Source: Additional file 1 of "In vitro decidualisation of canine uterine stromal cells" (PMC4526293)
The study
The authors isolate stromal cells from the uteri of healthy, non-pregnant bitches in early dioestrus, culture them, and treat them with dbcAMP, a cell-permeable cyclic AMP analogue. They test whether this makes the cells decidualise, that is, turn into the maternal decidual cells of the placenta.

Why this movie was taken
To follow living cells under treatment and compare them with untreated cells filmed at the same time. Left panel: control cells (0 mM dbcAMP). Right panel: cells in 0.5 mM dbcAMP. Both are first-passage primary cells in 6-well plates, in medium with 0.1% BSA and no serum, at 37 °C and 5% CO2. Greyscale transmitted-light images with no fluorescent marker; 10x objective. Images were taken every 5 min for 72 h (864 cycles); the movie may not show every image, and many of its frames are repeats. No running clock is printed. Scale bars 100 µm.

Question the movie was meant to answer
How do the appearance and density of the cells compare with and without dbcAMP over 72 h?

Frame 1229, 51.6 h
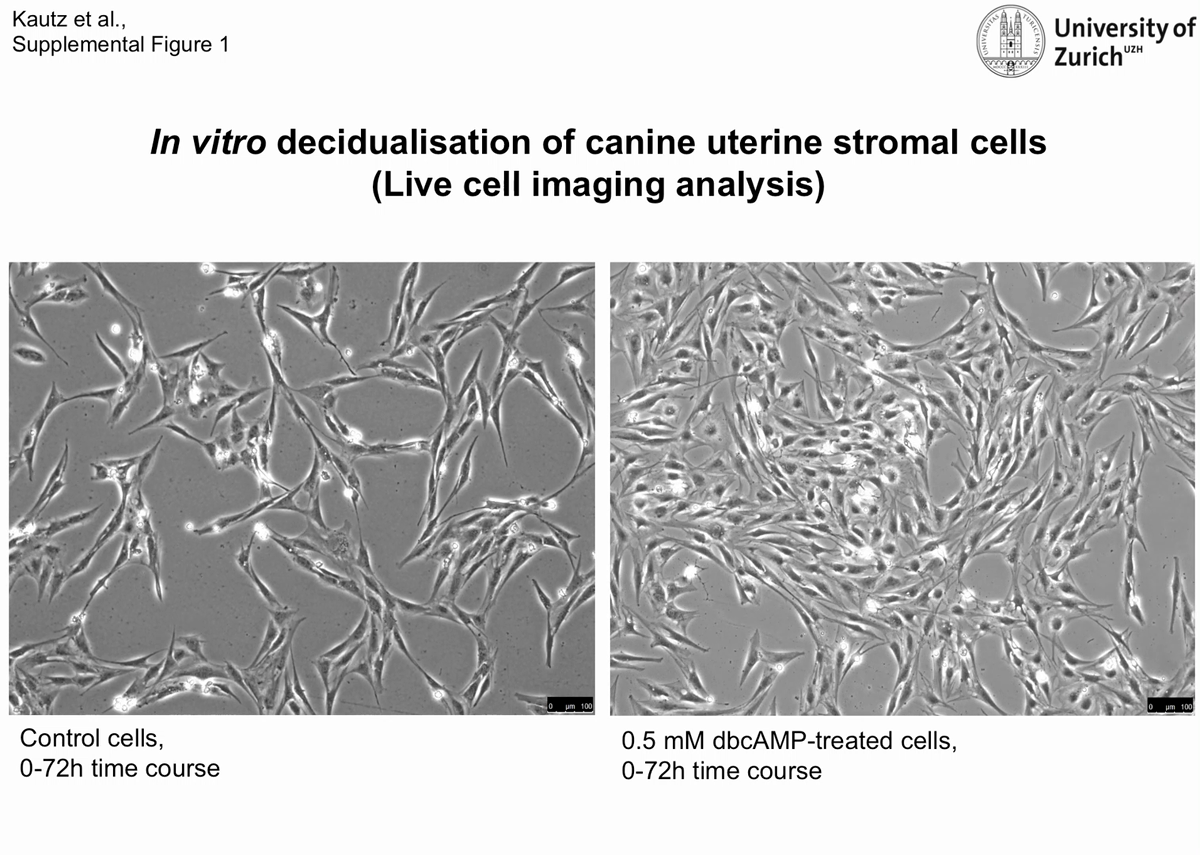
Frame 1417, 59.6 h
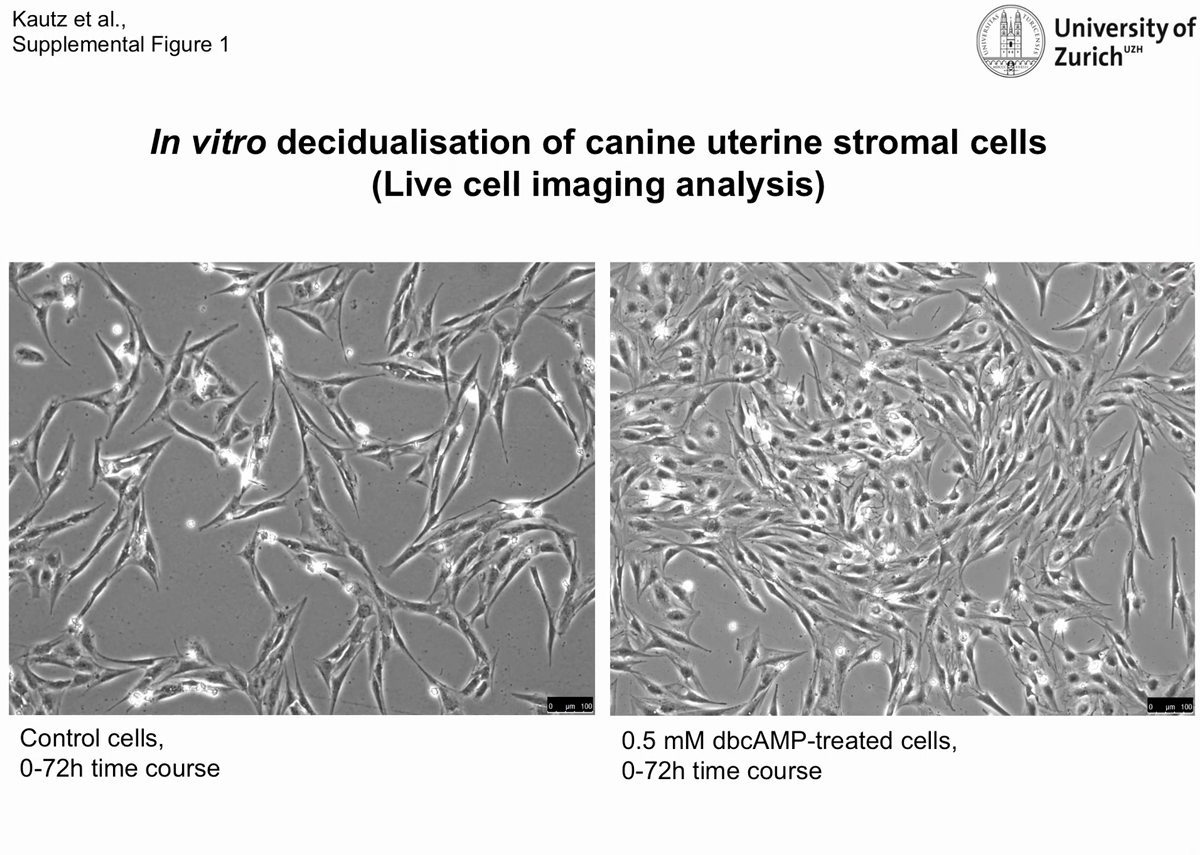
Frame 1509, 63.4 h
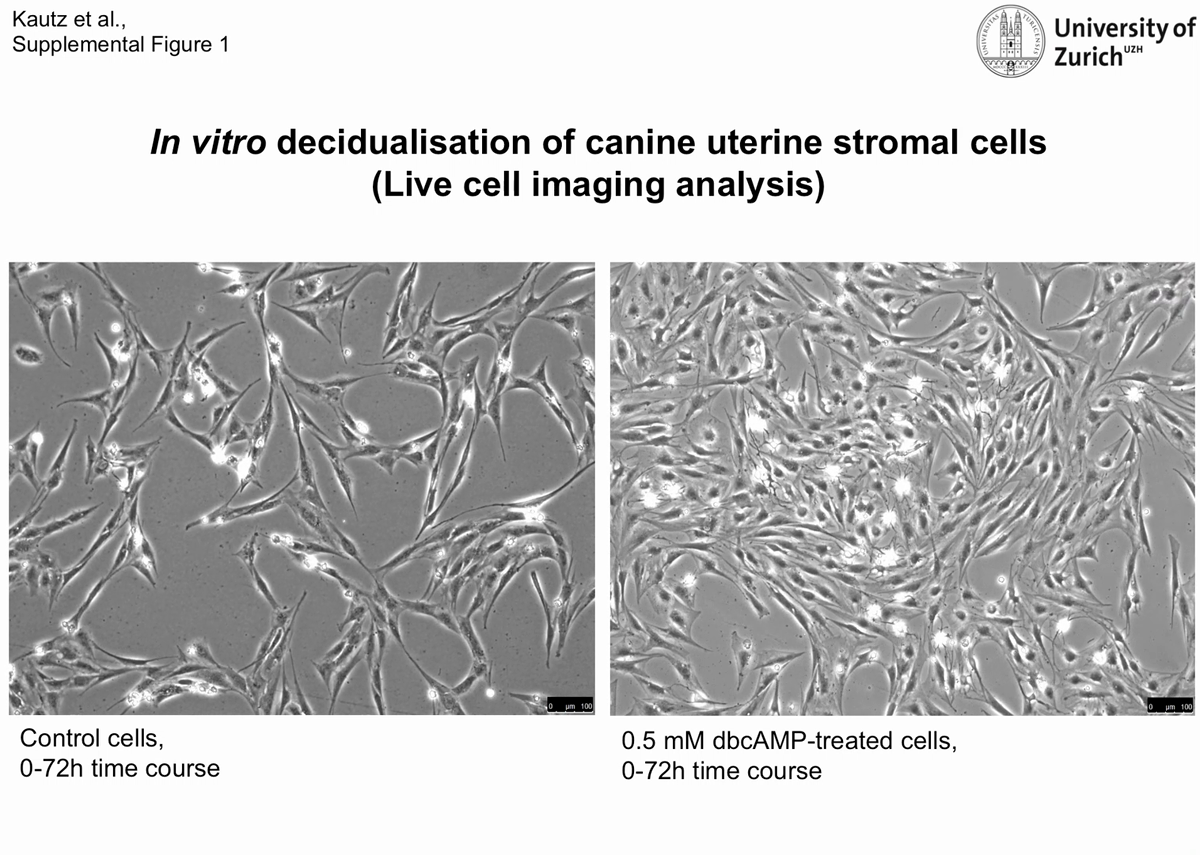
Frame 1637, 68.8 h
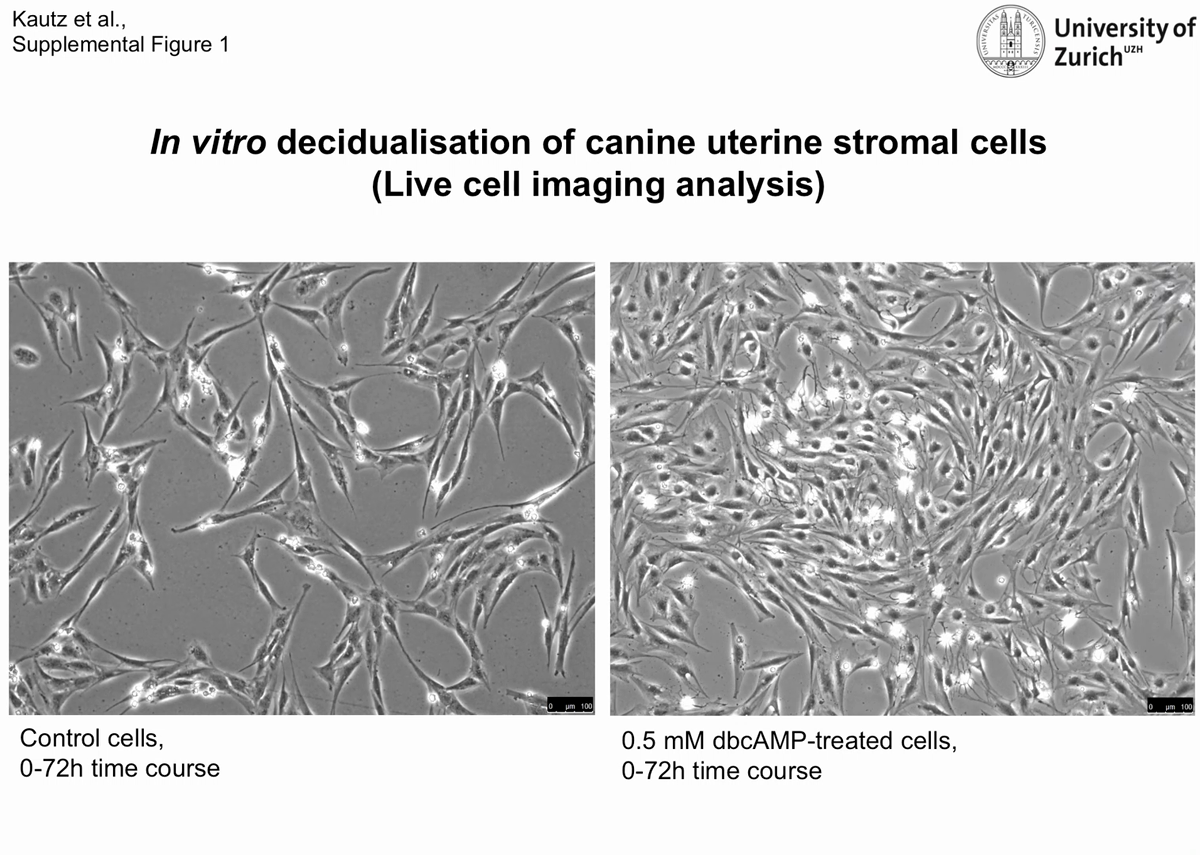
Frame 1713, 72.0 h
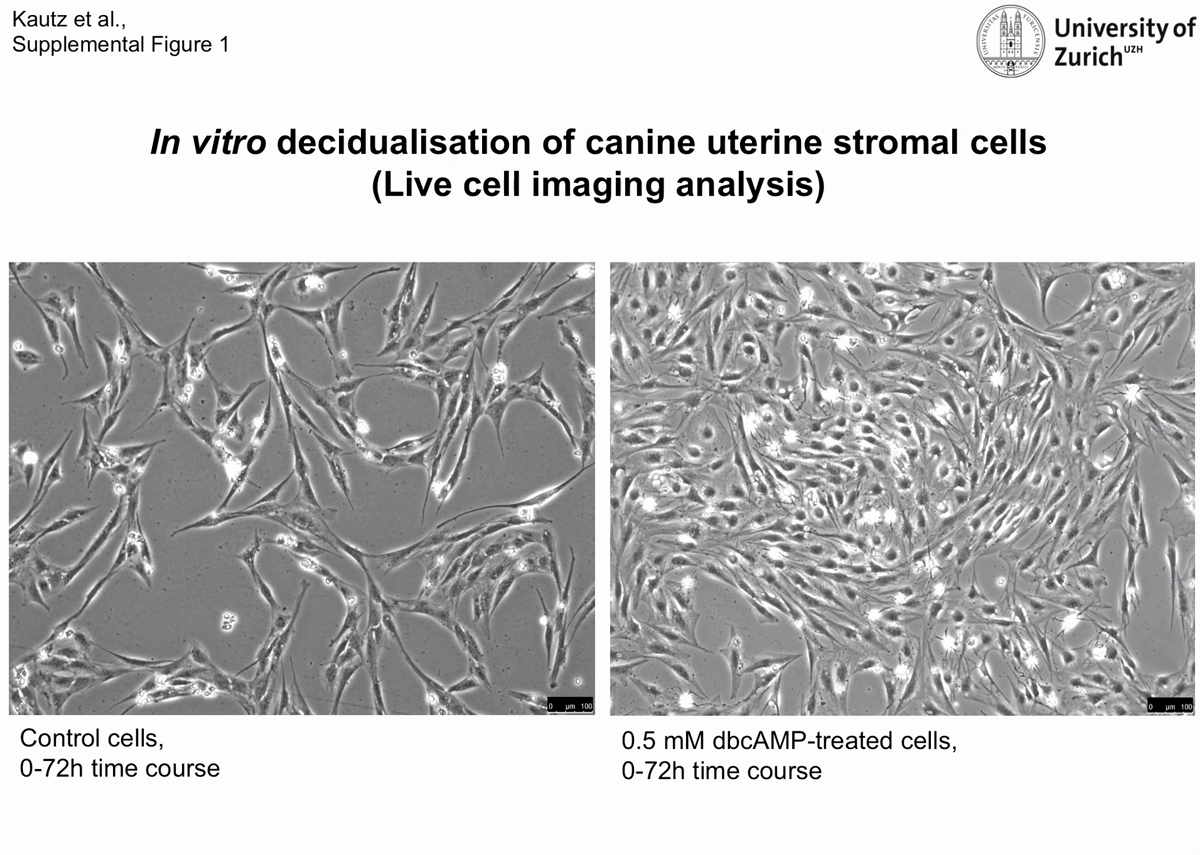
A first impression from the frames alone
Radially symmetric, 'fried-egg' cells hold nearly the same place and shape for about 20 h. Seen: at least two wide, rounded, flat cells, each with a clear central nucleus and no dominant long processes, occupy nearly the same sites in successive sheets. The left one is visible from about 47 h to 72 h and the upper-right one from about 51-53 h to about 70 h, while spindles stream past. The control has no obvious counterpart. Inference: these cells may have lost front-rear polarity and motility, which is a stronger candidate for a decidual-like state than the plump cells packed inside the ring. They qualify the summary's view that the broad shape is reversible: the inner-ring broad cell collapsed, but these did not. They could also be pre-existing large, senescent or multinucleate cells, or another cell type.

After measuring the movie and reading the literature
Round flat cells: some last, some collapse
In one dish of dog uterine cells given a cyclic AMP analogue, about half of the round, flat "fried-egg" cells counted (8 of 17) kept that look for the last 17 hours, while the others contracted or became elongated, and the round shape itself is the change the paper already describes.

What goes against the claim comes first. The reader proposed that fried-egg cells outside the ring keep place and shape for about 20 h, having lost polarity and motility. Only one of three cells fitting the description does this. Decidual identity, senescence and polarity need stains, and drug versus crowding needs density-matched wells; none can be tested from this movie.

The cells are real. The left one is a single track for a nominal 28 h after a break in the treated panel at frame 1042, but it was a fan beside a closing gap and became a disc only at about 57 h. "Upper right" fits two cells. One was round from about 49 h and moved 12 um in 23 h. The other, beside the curved gap, was a spindle until about 51 h, then round for 17 h, moving 54 um in 20 h.

Lost motility is not supported. Median 20 h displacement was 20 um in treated and 25 um in control tracks; the three cells rank at percentiles 64, 8 and 93. Rounder treated cells moved slightly less (rho -0.18, p 0.006), but round versus other cells did not differ (p 0.15).

The lack of a control match holds better. In a shuffled count at 54.6 h, 17 of 103 treated and 0 of 42 control round-nucleus detections were scored as fried eggs (p 0.003). Blinding was imperfect, and this is one field per condition. The cruder automatic score did not separate the panels (30/226 versus 10/118, p 0.22). Several fried eggs lie inside the ring, so the location claim fails.

Persistence is mixed. Of the 17, 8 stayed round to the end (17 h; three of them less clear), 3 became elongated or triangular and 6 contracted into bright or branched bodies. One of the six clearly re-spread after about 8 h and another probably did. So the idea that these cells differ from a collapsing cell in the ring is not supported as a rule.

The simplest account is the rounding the paper reports: its text says cells go from elongated to rounded, and Fig. 2a shows this field with such cells at 48 and 72 h. Figs 4 and 6-8 give bulk or ultrastructural changes not tied to individual cells. Dog stromal cells are elsewhere described as larger and rounder after cAMP, and human decidualisation did not change wound-healing migration. What remains is a small descriptive addition: individual histories of 17 cells in one field. A large senescent or multinucleate identity stays open for the left cell.

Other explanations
1) Crowding or gap-filling as main cause, ~20%: FOR, the left cell widens as its gap closes, treated field denser; AGAINST, a and b lie beside gaps and dense control clusters had 0 blind hits. Needs density-matched controls; cannot be run. 2) Large senescent or multinucleate cell: open for the left cell (~25%: unusually wide, probably broad since ~25-30 h; AGAINST, one compact dark nuclear region); unlikely for b, a former spindle. Needs DNA and senescence stain. 3) Epithelial contaminant, ~5%: cytokeratin only sporadic in the paper. Needs stain. 4) Different cells passing through one site: rejected for left, a and b after their track starts. 5) Drift, focus or repeated frames: rejected for the treated panel after 1042; hours are nominal. 6) Lost motility: tested, not supported (percentiles 64, 8, 93; p 0.15), although rho -0.18 leans weakly that way.

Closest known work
Nearest: the source, PMC4526293 (opened, text in part, all figures): same rounded cells in the same field. Left as new: only the individual time courses (8/17 stay round 17 h; spindle origin of b; contraction of some), in one field. PMC8996927 (opened by keyword): DUS cells larger and more rounded after cAMP; no tracking in passages read. PMC8505820 (opened by keyword): human cells, decidualisation did not significantly affect wound-healing migration; population assay. PMC5724991 (opened by keyword): senescent subpopulation in decidualising human cells; no shape match in passages read. PMC10941090 (opened by keyword): canine kinome, no matching shape data in passages read.

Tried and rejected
First tracker over-counted (~781 detections per late treated frame) and gave a false 48 h match for two different cells; a heavier version returned nothing; the third gave ~330 nuclei. Automatic nuclear roundness alone rejected as a counter: it accepts packed spindles, gaps and caption text. Cell (1105,404) rejected as the upper-right cell. Control dark patch (180,655) rejected as a round cell; gone by 58 h. Earlier reading that cells were 'stable for at least 20 h (left; a)' narrowed: the left cell was a disc for only ~15 h. Ten literature searches would be the limit; nine made, none gave single-cell shape lifetimes.

